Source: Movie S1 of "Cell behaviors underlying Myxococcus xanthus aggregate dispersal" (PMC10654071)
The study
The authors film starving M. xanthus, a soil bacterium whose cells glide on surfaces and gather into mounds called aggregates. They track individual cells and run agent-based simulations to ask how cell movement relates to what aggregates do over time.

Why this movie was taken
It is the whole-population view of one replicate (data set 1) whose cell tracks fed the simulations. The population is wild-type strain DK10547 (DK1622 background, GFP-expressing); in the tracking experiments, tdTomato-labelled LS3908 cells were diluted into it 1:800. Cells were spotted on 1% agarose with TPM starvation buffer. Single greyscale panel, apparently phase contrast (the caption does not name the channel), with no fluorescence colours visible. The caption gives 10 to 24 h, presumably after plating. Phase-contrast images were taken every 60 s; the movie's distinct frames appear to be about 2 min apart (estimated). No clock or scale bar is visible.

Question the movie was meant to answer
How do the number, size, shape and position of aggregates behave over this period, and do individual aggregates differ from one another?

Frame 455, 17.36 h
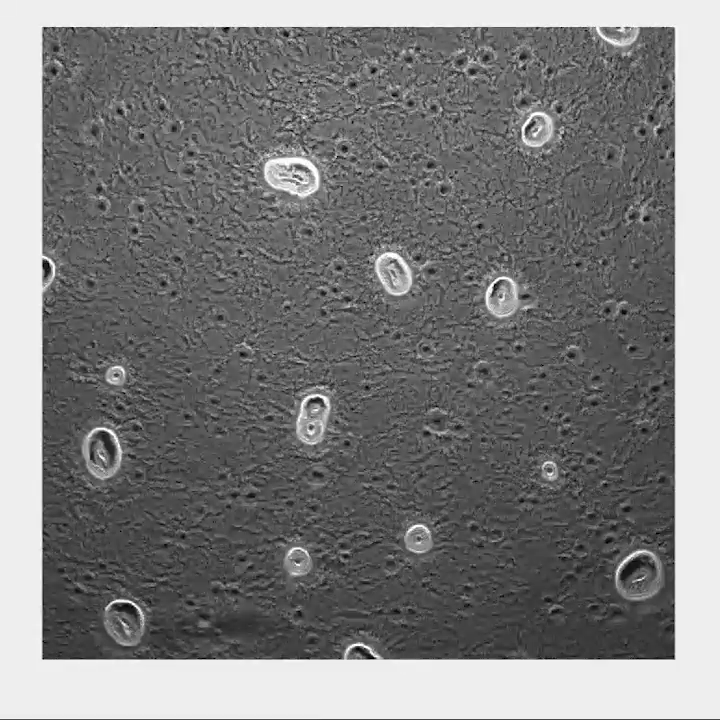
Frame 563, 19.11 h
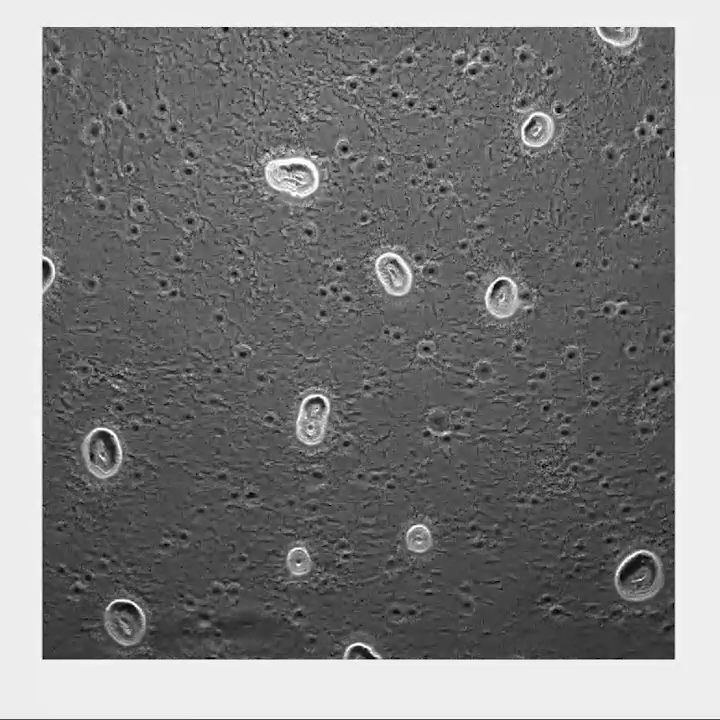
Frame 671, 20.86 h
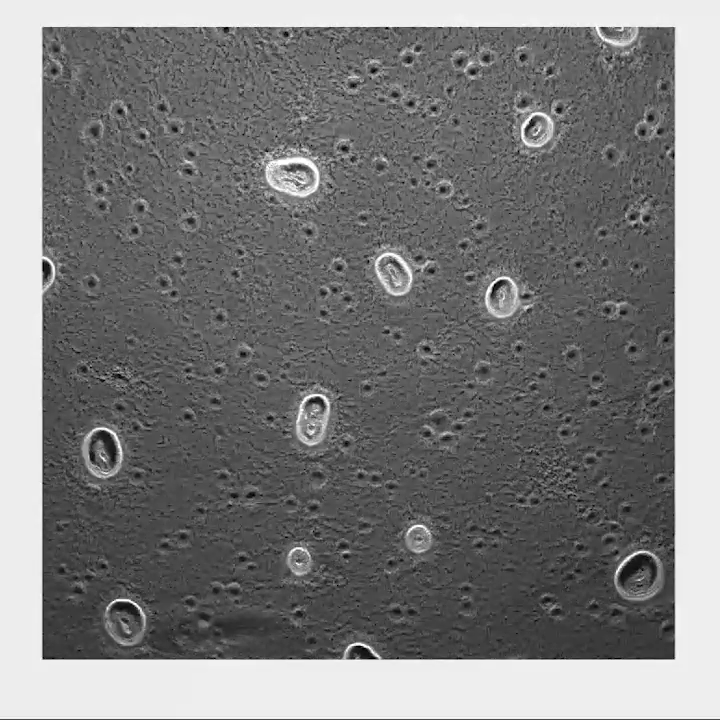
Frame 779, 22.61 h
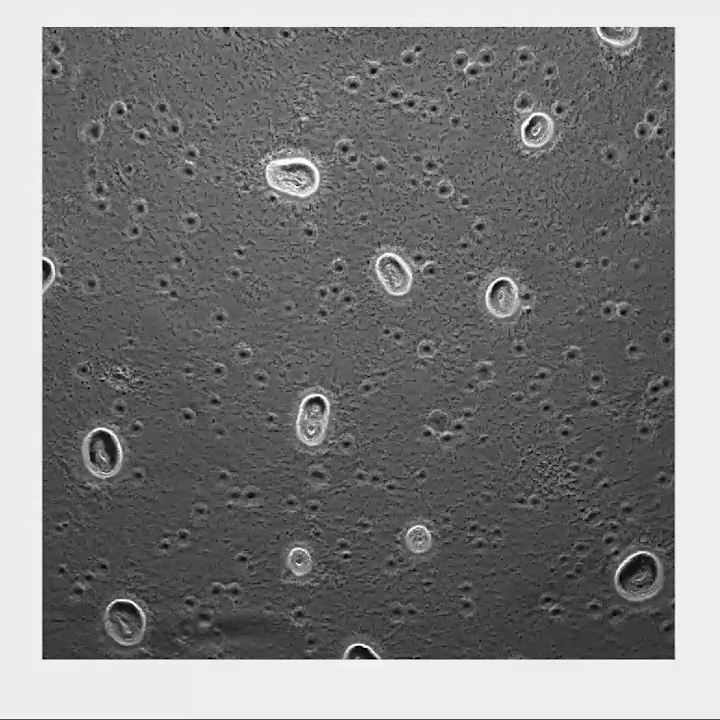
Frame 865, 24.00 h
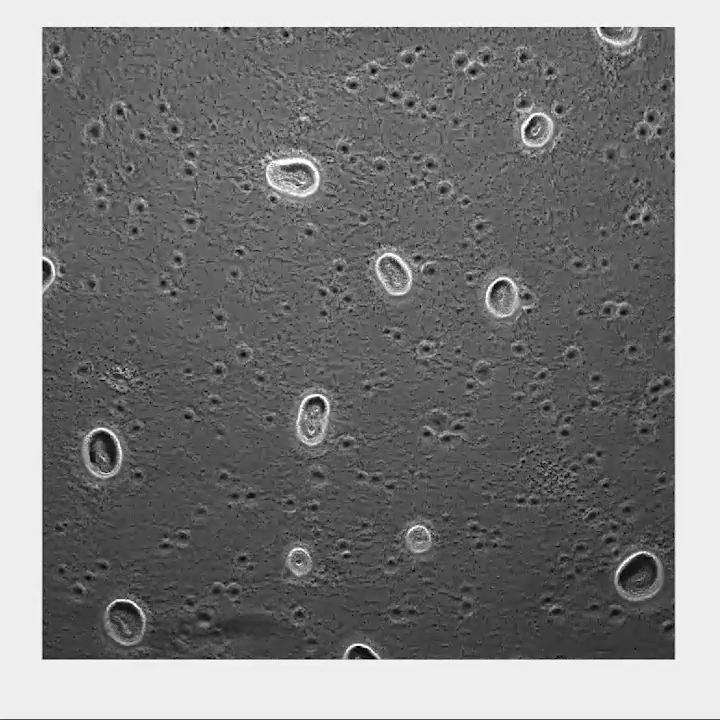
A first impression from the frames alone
Later collapses leave stronger, lasting granular scars. Seen: the two early crescents leave almost nothing, the 16 h collapse leaves a faint patch, and the collapses at about 18.2 and 18.8 h leave rough patches that persist to 24 h. The lower-right patch spreads over an area clearly larger than the tiny ring that collapsed. Inference: as development proceeds a growing fraction of mound cells may become unable to leave, through spore commitment, matrix attachment, becoming peripheral rods or death. A thinning mat could also simply reveal late residue better, and the sample is small.

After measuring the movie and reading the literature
Late-dissolving bacterial mounds leave strong granular patches
In one film of starving Myxococcus, the two mounds that dissolved last (about 18 to 19 hours) left grainy patches that kept changing at first and then became still, while four mounds lost before about 13 hours left weaker patches or none; what the grains are is unknown.

Grain identity and mechanism are untested: no marker, dye or single-cell track exists here, and the link to collapse time is not significant (n=7, p=0.07).

Dissolving Myxococcus mounds are usually described as emptying into their neighbours. In this film, 2 of 2 mounds lost after 18 h left dense fields of small grains whose fine texture at 23.7 h (14.0 each) exceeds all 300 background discs (maximum 9.0; discs overlap). The one lost at 16 h is weaker (10.8) and includes a bright speck. These patches are not explained by drift.

The contrast with early losses is softer than first stated. Of 4 early mounds, 2 show patches in time-averaged images, one beside pits, and 2 are at background. One patch, at a mound lost near 13 h, holds more dots than two of the later sites. A small spot lost soon after 10 h, now a pit, is also above background and was left out of the trend. Five hours after loss and relative to background, later sites score 3.59, 3.59 and 2.88 against 2.09, 1.85, 1.33 and 1.11. Early mounds were travelling crescents and late ones stationary rings, so time and mobility cannot be separated. A thinning mat alone does not remove the excess.

The wide lower-right scar is partly history: that mound was over four times larger at 11 h, and a textured skirt preceded collapse. Texture then rose slowly further out.

Timing is the most informative part. At the two late sites, fluctuation soon after loss is at or above the background 95th percentile, and the pattern resembles the final one no more than background does. By 21 h it matches at 0.86 and 0.87 (background 0.64); fluctuation ends below background. The grains thus look like material that kept changing and then settled. The 16 h site is a counterexample: nearly fixed within an hour, yet ending with more fluctuation than background. I infer, without test, that late-released cells are caught near home by field-wide arrest. Early commitment, mound history and debris remain possible.

In the low-dispersal movie two fading mounds show granular residue by eye; time dependence could not be tested.

The source passages I read do not discuss residue. Its Fig 1 GFP panel shows at most a faint patch at the left scar and none at the lower-right; Figs 2-6 and most supplements were not opened. The nearest opened paper describes mutant swarms leaving shallow immobile fruiting bodies. Left as new is residue at dissolved wild-type mounds.

A spore reporter, live/dead dye and tracks near collapsing mounds, across replicates, would decide.

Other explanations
1. Cells already unable to leave at collapse (first reader's idea), about 20%. For: residue tends to rise with loss time (Spearman 0.74, p=0.07, n=7); the 16 h site was nearly fixed within an hour. Against: at 2 of 3 sites the final pattern was not yet present at collapse. A cohort arresting gradually, such as peripheral rods, overlaps the best explanation.
2. Mound mobility, size and history, not loss time, about 20%. For: early-lost mounds were travelling crescents, late ones stationary rings, fully confounded here. Against: e_midright was mobile yet left a patch.
3. Agar relief, slime or lysis debris, about 10%. For: pits are common, 248 detected, two early patches sit at pits, and no GFP is seen at the lower-right scar. Against: two scars fluctuate before stabilising.
4. Thinning mat as sole cause, about 5%. For: background texture falls slightly, 4.5 to 3.9. Against: the excess remains after dividing by background at equal time since loss.
5. Compression, focus or drift: unlikely as the cause of the strong scars, since background discs in the same frames stay lower. Movie compression could still affect fluctuation values.

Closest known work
Nearest paper opened: PMC10701913 (keyword passages). Initial aggregates often dissolve or coalesce; in a mutant mrpC-promoter strain almost all mobile developmental swarms left a shallow immobile fruiting body behind, which the authors link to high-MrpC cells losing movement. Same: immobile material left where a group departs. Different: mutant, submerged culture, moving swarms; unlike wild type there. What is left as new: granular residue at dissolved wild-type mound sites, and its settling over hours, at 2 sites.
PMC10654071 (source, opened): same mounds, no residue in passages read.
PMC8468851 (opened by passages): fruiting bodies shrink, merge and disappear; nothing on residue found.
PMC13484084 (abstract-length text only, no keyword match): abstract in search result describes quiescent peripheral rods around fruiting bodies.
Xie 2011 and Bahar 2014 were not found in the searchable set, so they remain unread.

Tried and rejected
Coarse texture without pit masking was dominated by pits. A tight pit mask left too few pixels at e_right; redone with a pit detector. A fully frozen deposit at collapse was tested by correlation with the final image: not supported at 2 sites, not excluded at the 16 h site. Mat thinning tested by normalisation. Skirts round persistent mounds: the code returned no mounds twice, so no measurement. Automatic site list in Movie S2 contaminated by banner and edges, not used. Two small pit-centred spots were excluded from the trend; this choice favours the trend.

